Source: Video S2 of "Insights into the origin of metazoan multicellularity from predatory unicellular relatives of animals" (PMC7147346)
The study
The authors isolated three single-celled holozoans, Syssomonas multiformis and two Pigoraptor species, from freshwater samples and describe their cell forms, behaviour, life cycles and ultrastructure in clonal culture.

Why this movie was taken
It is part of the basic light-microscopy description of live Syssomonas multiformis (clone Colp-12, from a freshwater pool in Vietnam), and concerns a cell at the substrate and its flagellum. Cultures were kept with the bodonid flagellate Parabodo caudatus, itself fed on Pseudomonas fluorescens bacteria, so other organisms may be in view. Live cells were observed at 22 °C. No treatment or fluorescent marker is mentioned; colours report nothing specific. The methods name DIC optics with a 63x water-immersion objective, but the bright halos look more like phase contrast, so the optics are unsure. Single panel with a black border. No labels, clock or scale bar; frame interval and playback speed are not given. Nothing in the frames marks which object is Syssomonas.

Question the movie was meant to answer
How do the cell and its flagellum behave at the substrate, and does anything change in the surroundings?

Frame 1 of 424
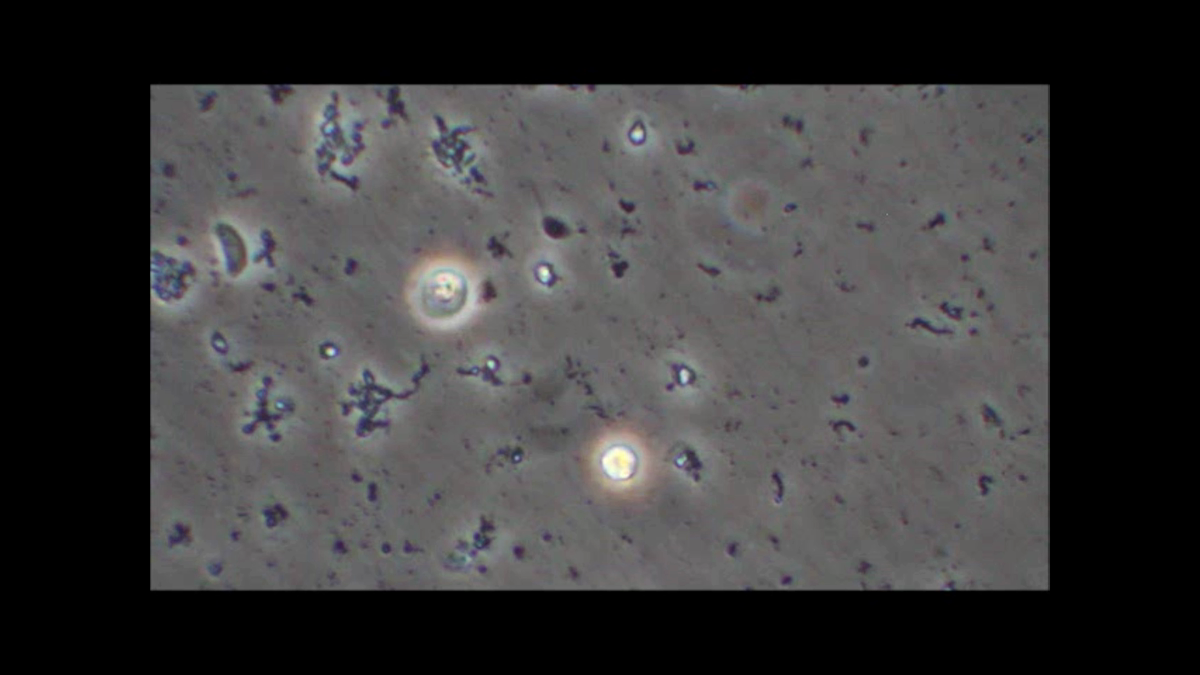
Syssomonas multiformis is a unicellular predator related to animals, described as swimming with a single posterior flagellum and also able to become amoeboid or encyst. It is known to feed on other flagellates such as Parabodo, the biflagellate prey in this culture, which itself eats bacteria. A flagellum beats because dynein slides its microtubule doublets past one another. In a free cell the beat gives thrust; in a cell held against the substrate, the same beat should instead drive water past the body. The movie can test this by showing whether a cell stays put and whether nearby bacteria and particles drift in response.

At this moment two rounded, strongly refractile cells lie among scattered bacteria and bacterial clumps. The larger has a smooth outline and granular contents gathered toward one side, perhaps food vacuoles or reserves, and is a reasonable candidate for Syssomonas. The smaller, uniformly bright one could be another Syssomonas, a cyst, or a cell at a different focal depth. No flagellum is resolved on either, possibly because it beats too fast or lies out of focus. A dark, tapered cell nearby seems to trail a thin process, so it is probably a flagellate, either prey or Syssomonas. One frame cannot show attachment, beating or flow.

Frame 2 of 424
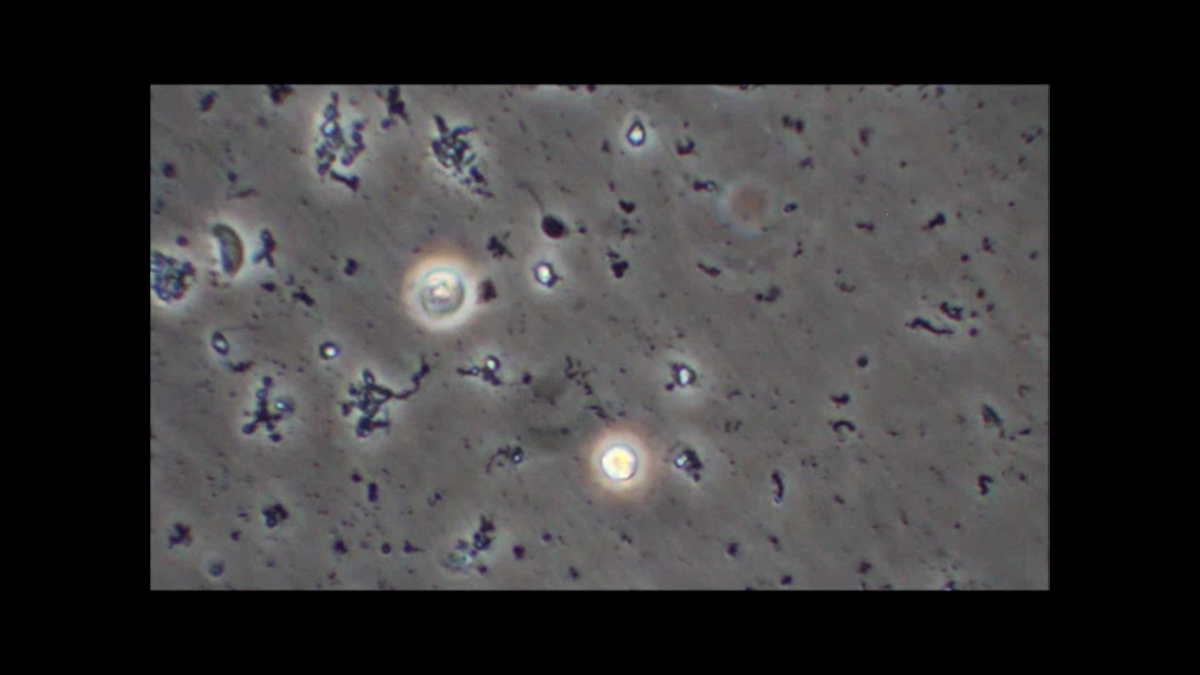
The large rounded cell is being pushed or is turning on the spot, not swimming. It shifts by about 0.3 µm, a small fraction of its width, and its granular contents sit differently, while the clumps beside it and the small bright cell keep their places, so stage drift cannot explain it. A faint filament, barely above the background, seems to curve from the cell's flank toward the dark tapered cell. A beating flagellum there would rock a lightly held cell in just this way, though two frames cannot show a beat.

The dark tapered cell gives a second hint of motility: its body looks rounder, as if it has pivoted, and its thin process lies at a new angle with more bend. That supports the process being a flagellum rather than stuck debris. The cell's identity remains open.

A few of the finest particles have changed position without a common direction, which Brownian motion could explain. Two frames show neither a beat rhythm nor a flow.

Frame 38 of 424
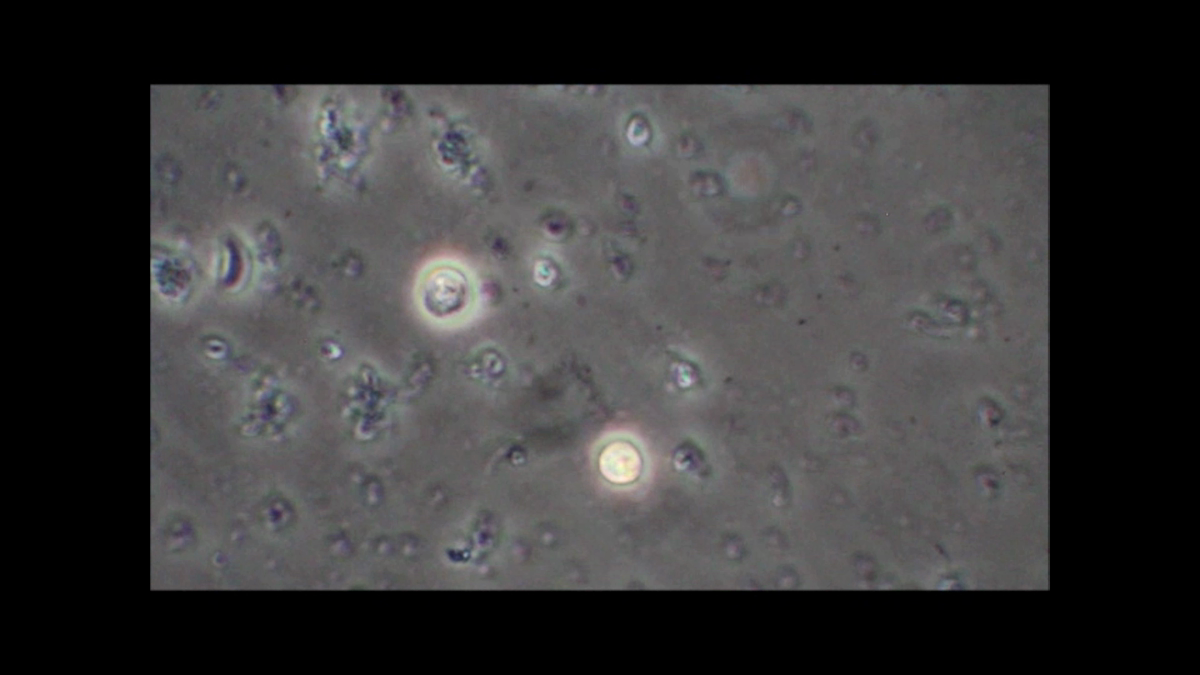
The large rounded cell is rocked by a beating flagellum while it stays where it is. Its body jerks back and forth by a few tenths of a micrometre roughly every three to four frames, and a very faint filament shows beside it at changing angles, reaching toward the tapered cell. Each position lasts a frame or two, so the beat is barely sampled. The smaller cell does not share the jerks, which rules out stage vibration. A cell that rocks but does not travel is probably held lightly at the substrate.

The smaller cell also has a flagellum, and it moves more slowly. A thin, curved filament runs out beside it early in the interval, keeps its arc for about ten frames, is lost, and returns for several frames before the focus moves. This makes a cyst unlikely.

The refocusing shows how the scene is layered. The bacterial clumps blur together, so they probably lie in one thin film on the glass, while both rounded bodies stand taller than that film. The tapered cell stays in place, though its process fades, and the settled clumps show no shared drift.

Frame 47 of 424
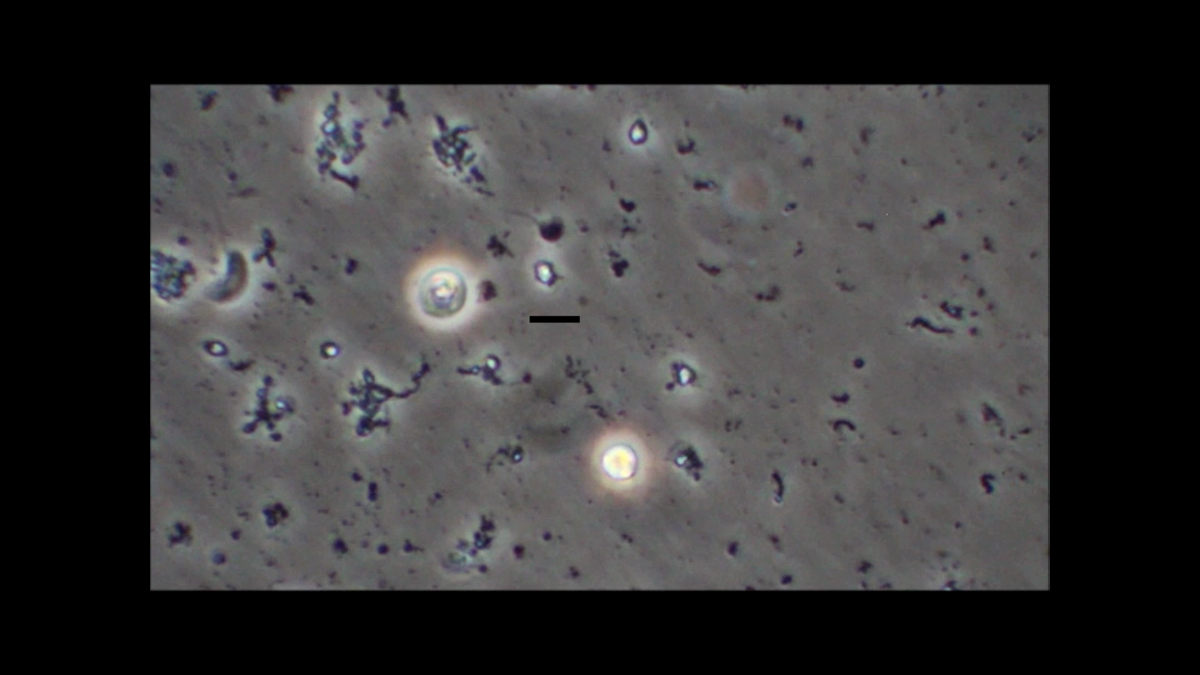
The large rounded cell still carries an active flagellum, although the shifting focus hides most of it. At one moment a thin line stands out from its flank toward the tapered cell's side and then is gone, while the cell itself holds its place. Its contents now appear as bright granules inside a smooth rim; this is probably a different level of the same cell, not internal rearrangement. It is about as wide as the bar that has just appeared, whose length is not given.

The curved cell beside the large bacterial clump moves more obviously. Its crescent-shaped body tilts from nearly upright to oblique while the clump stays put, then looks broader and paler. A flagellate nudged by its own flagellum could pivot like this, but none is resolved on it and the focus is moving, so some of the change is probably optical.

With the focus back on the bacterial film, the clumps resolve into short rods and branching chains in their former positions, supporting the idea that they are stuck to the glass. Settled bacteria cannot reveal a weak current, so flagellar pumping is neither shown nor excluded.

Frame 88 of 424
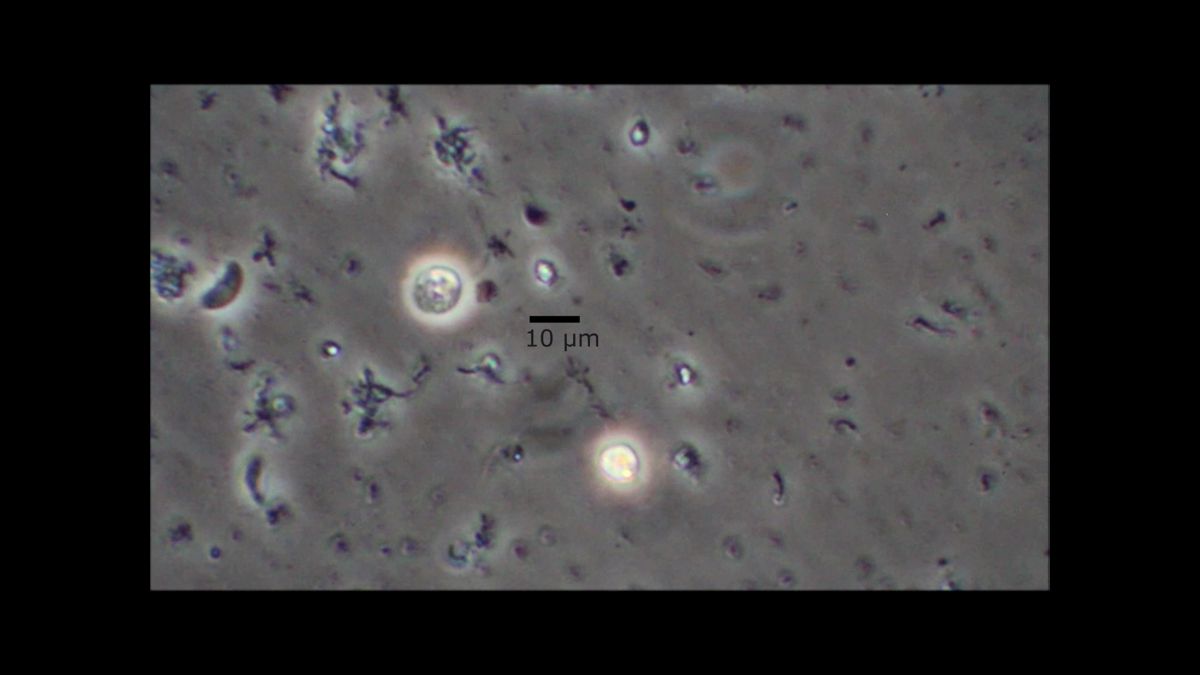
The larger rounded cell is beating a long flagellum. Through the second half of the interval a thin filament stands out from its flank toward the tapered cell and the clump beyond it, in a new position at almost every frame, straight at one moment and bent at the next. The rapid change suits a dynein-driven beat in a cell that stays put, about 10 µm wide by the now-labelled bar. Its rounded, granular body with one long flagellum makes it a strong Syssomonas candidate.

The smaller cell's flagellum behaves differently. It returns as a thin curved arc about as long as the scale bar, or slightly longer, holds nearly the same shape for some fifteen frames, then fades. It is bending slowly or resting between movements.

Meanwhile a slender, curved cell arrives beside a small bacterial clump and advances past it toward a branched cluster. Its size and shape suit Parabodo, and bodonids are known to glide on a trailing flagellum, but none is resolved here. The other crescent-shaped cell swings to a new tilt beside its clump, supporting genuine pivoting. No shared particle drift reveals pumping.

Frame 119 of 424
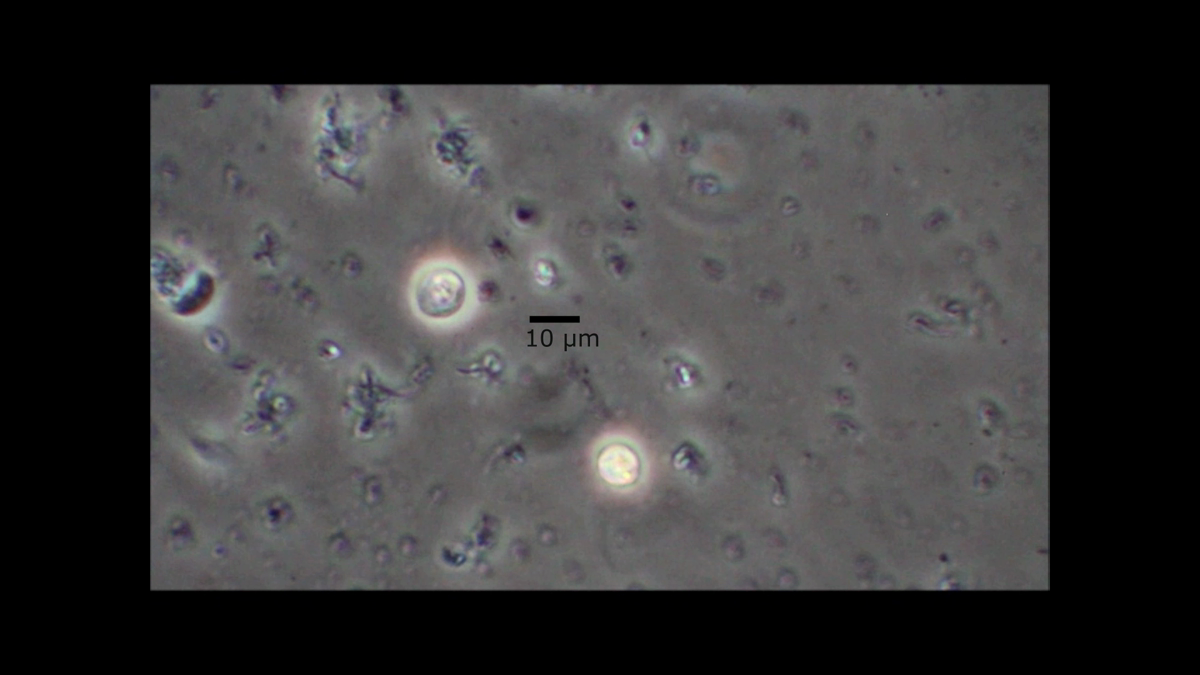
Both rounded cells work a flagellum while staying in place, but at very different speeds. The larger cell's filament shows most plainly at the start, when it changes from a straight line to a strong bend within three frames. After that it is faint, but movement is confined to a narrow fan beside the cell, reaching toward the tapered cell and its clump. The body rocks by a few tenths of a micrometre with the beat.

The smaller cell's flagellum returns below its body and stays in a shallow arc through most of the interval, swinging slowly closer to the cell and fading at the end. It appears as the bacterial film softens, so it probably lies at a different level from the film. No travelling bend can be followed along it. The settled bacteria show no flow.

The two slender or crescent cells move more widely. The one beside the large clump swings back and forth, then ends pressed closer to it. The other pivots near its small clump until it lies almost crosswise, then abruptly moves off by roughly half a scale bar and blurs. Both suit flagellates, probably Parabodo, working around bacterial food, though no ingestion is visible.

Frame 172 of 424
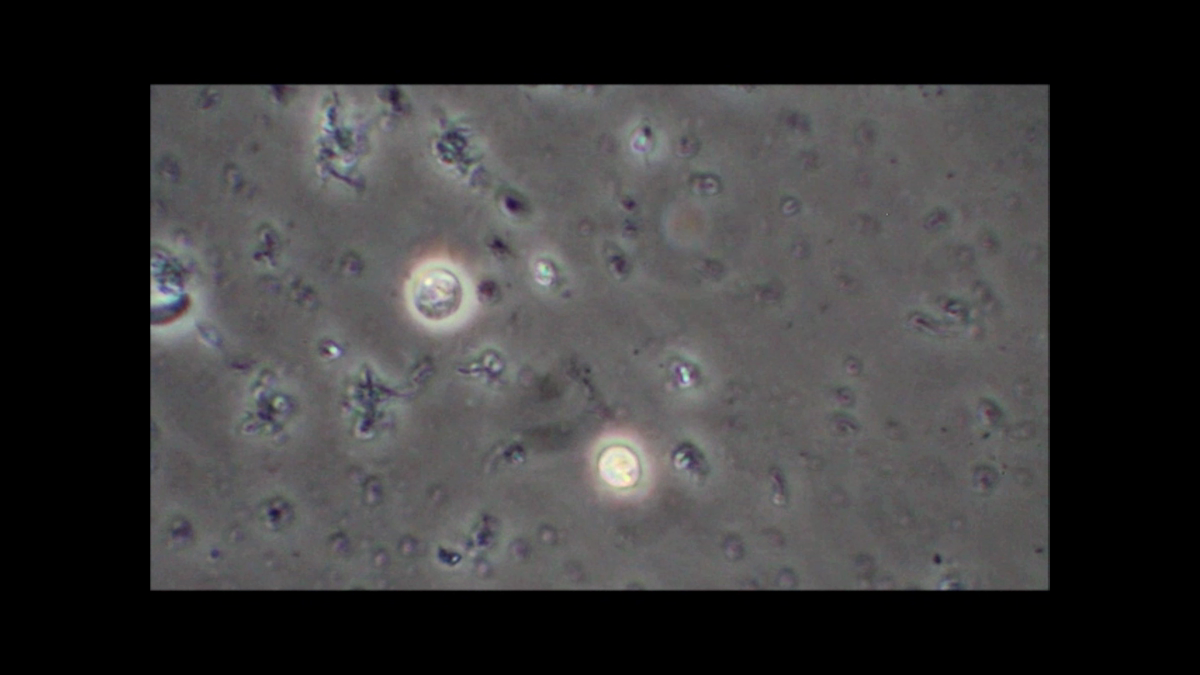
The larger rounded cell keeps its flagellum beating: the filament appears at one angle, then another, across a fan toward the tapered cell, and the body rocks in step without travelling. The smaller cell's flagellum moves more slowly. It bows below the body for more than twenty frames, is lost, then reappears leaning to the opposite side and straighter before vanishing. One slow sweep, or pauses between faster movements, would both fit. It is visible at one point while the bacterial film is sharp, so the earlier placing of it at a different level from the film was too firm.

The dark tapered cell, which showed a thin process at the start, creeps about 3 µm closer to the neighbouring clump while settled bacteria stay put; thin filaments show at its ends, so it probably moves by its own flagella. One out-of-focus body, probably floating above the film, drifts about 15 µm, broadly toward the settled cells. A single body could be carried by a current or swim.

The blurred slender cell leaves the field early. The crescent cell creeps around the large clump's edge, turning as it goes, which suits a flagellate, probably Parabodo, keeping close to bacterial food.

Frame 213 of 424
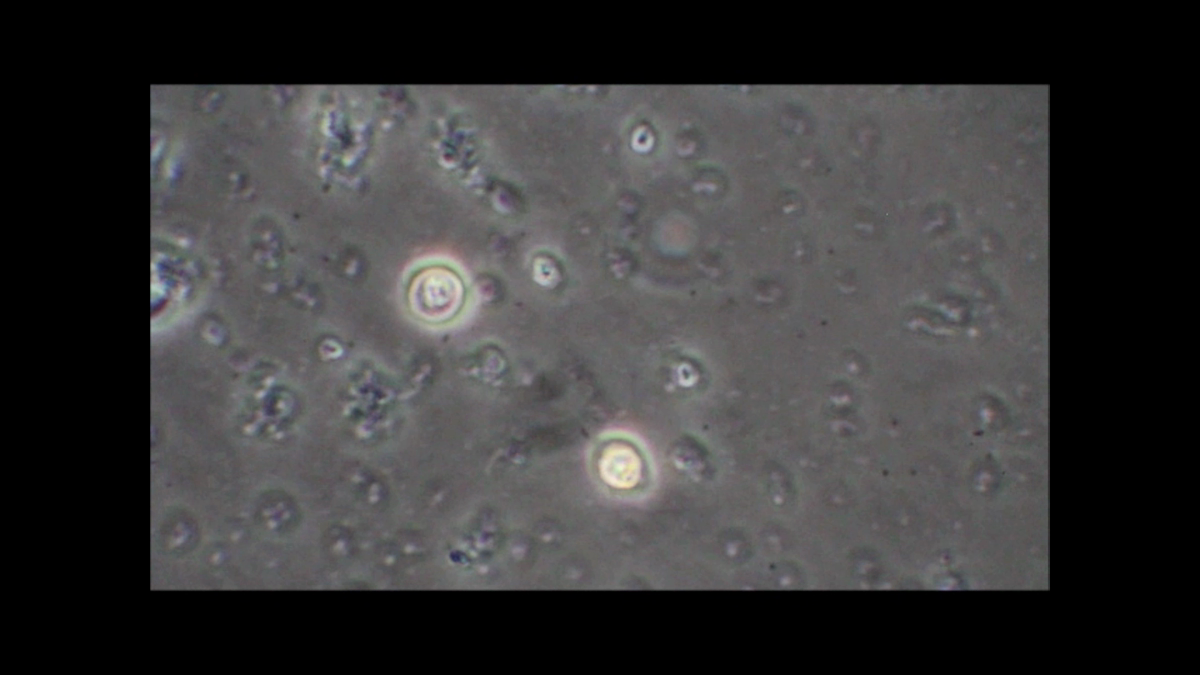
The larger rounded cell beats its flagellum steadily, and here the rhythm can be read. The filament swings between two sides of a fan pointing toward the tapered cell, and the body rocks by about 0.3 to 0.4 µm in time with it, once every three to four frames. With only about three distinct views per cycle, the true beat could be faster. The smaller cell does not rock in this way. Its flagellum is unseen for most of the interval, then returns for a few frames as a long line sloping outward at a lower angle than before.

A few small particles between the two cells slip about 4 to 6 µm, mostly toward the smaller cell, while particles elsewhere only jitter. That is a tentative hint of moving water, but too few particles to map a current. The floating body now wanders only a few micrometres.

The crescent cell, probably Parabodo, keeps working around the large clump until the field's edge cuts off much of its body. A small pale body below the clump turns without leaving its spot, probably a bacterium or small cell loosely tethered. Late on, another pale body appears at the field's edge above the clump, perhaps an arriving flagellate.

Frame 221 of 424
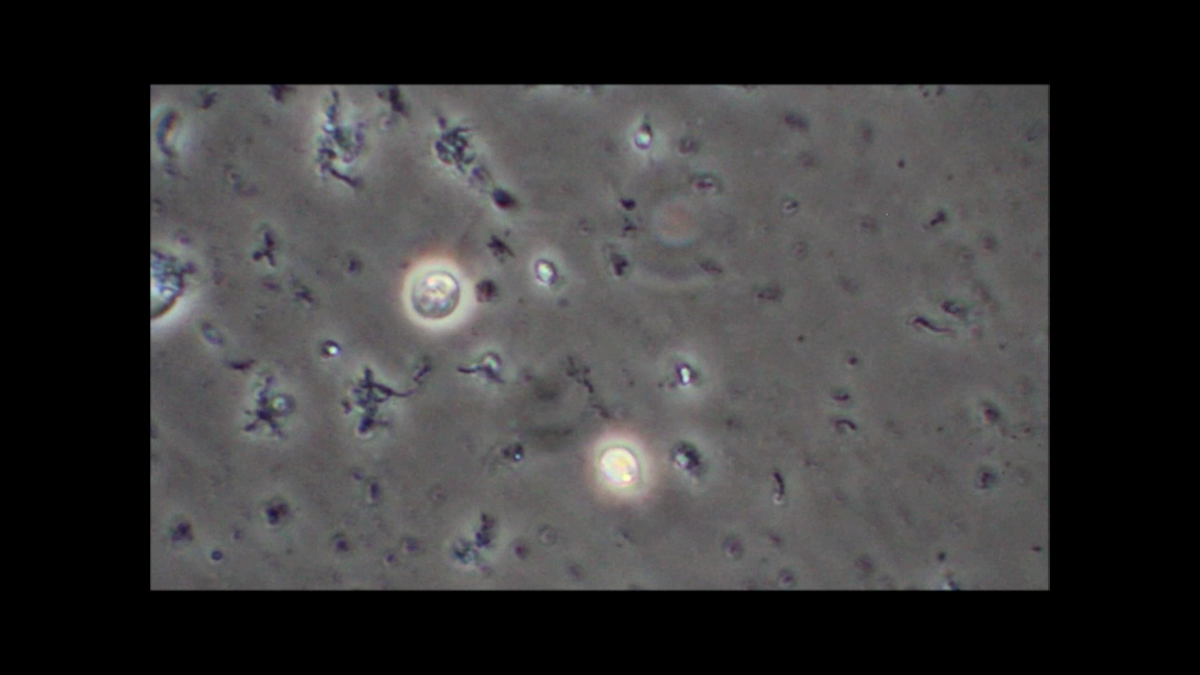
The two rounded cells remain settled, and neither shows a flagellum, so this brief interval says nothing more about beating. The thin, branched line beside the smaller cell sharpens together with the bacterial film and follows a fixed, jagged path, so it is a chain of bacteria and not a flagellum. The large cell's contents change from a dark-edged ring to a granular disc as the focus returns to the film. Its granules, perhaps food vacuoles or reserves, are probably being seen at another level, not rearranging.

The pale body at the field's edge above the large clump now resolves as a slender, curved cell, which strengthens the case for a flagellate, probably Parabodo, close to the bacterial film. The floating body shifts only about 2 µm, and the settled bacteria reappear in their former places, so there is still no sign that either rounded cell is pumping water.

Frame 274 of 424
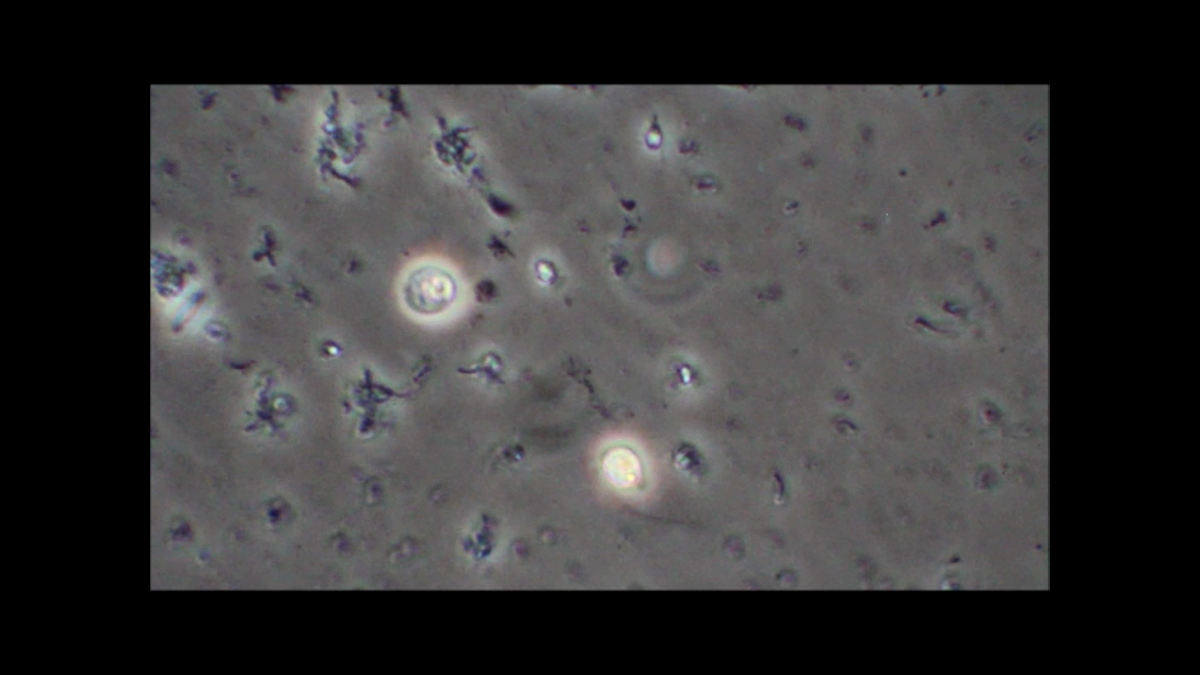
Both rounded cells are active at the substrate. The larger keeps beating its flagellum about once every three to four frames and rocks with it. The fan still reaches toward the tapered cell but has begun to swing round toward the open space beside it, so the flagellar base, or the whole lightly held cell, is probably turning slowly.

The smaller cell's flagellum shows three separate times: first as a nearly level line rising slightly outward, then sloping away below, and at the end as a long, shallow line well over a cell diameter long. Each position lasts several frames, so this is slow bending or repeated pauses, not a rhythm like its neighbour's.

Evidence for pumping is tentative. Two small particles between the cells slip about 4 and 7 µm and the floating body about 8 µm, all broadly toward the smaller cell, while most others jitter. The tapered cell stays by its clump, pivoting, with thin filaments at its ends.

The slender cell at the field's edge swings and leaves. Another narrow cell appears abruptly at the end, pressed between the large clump and the small pale body; it is probably the crescent flagellate returning.

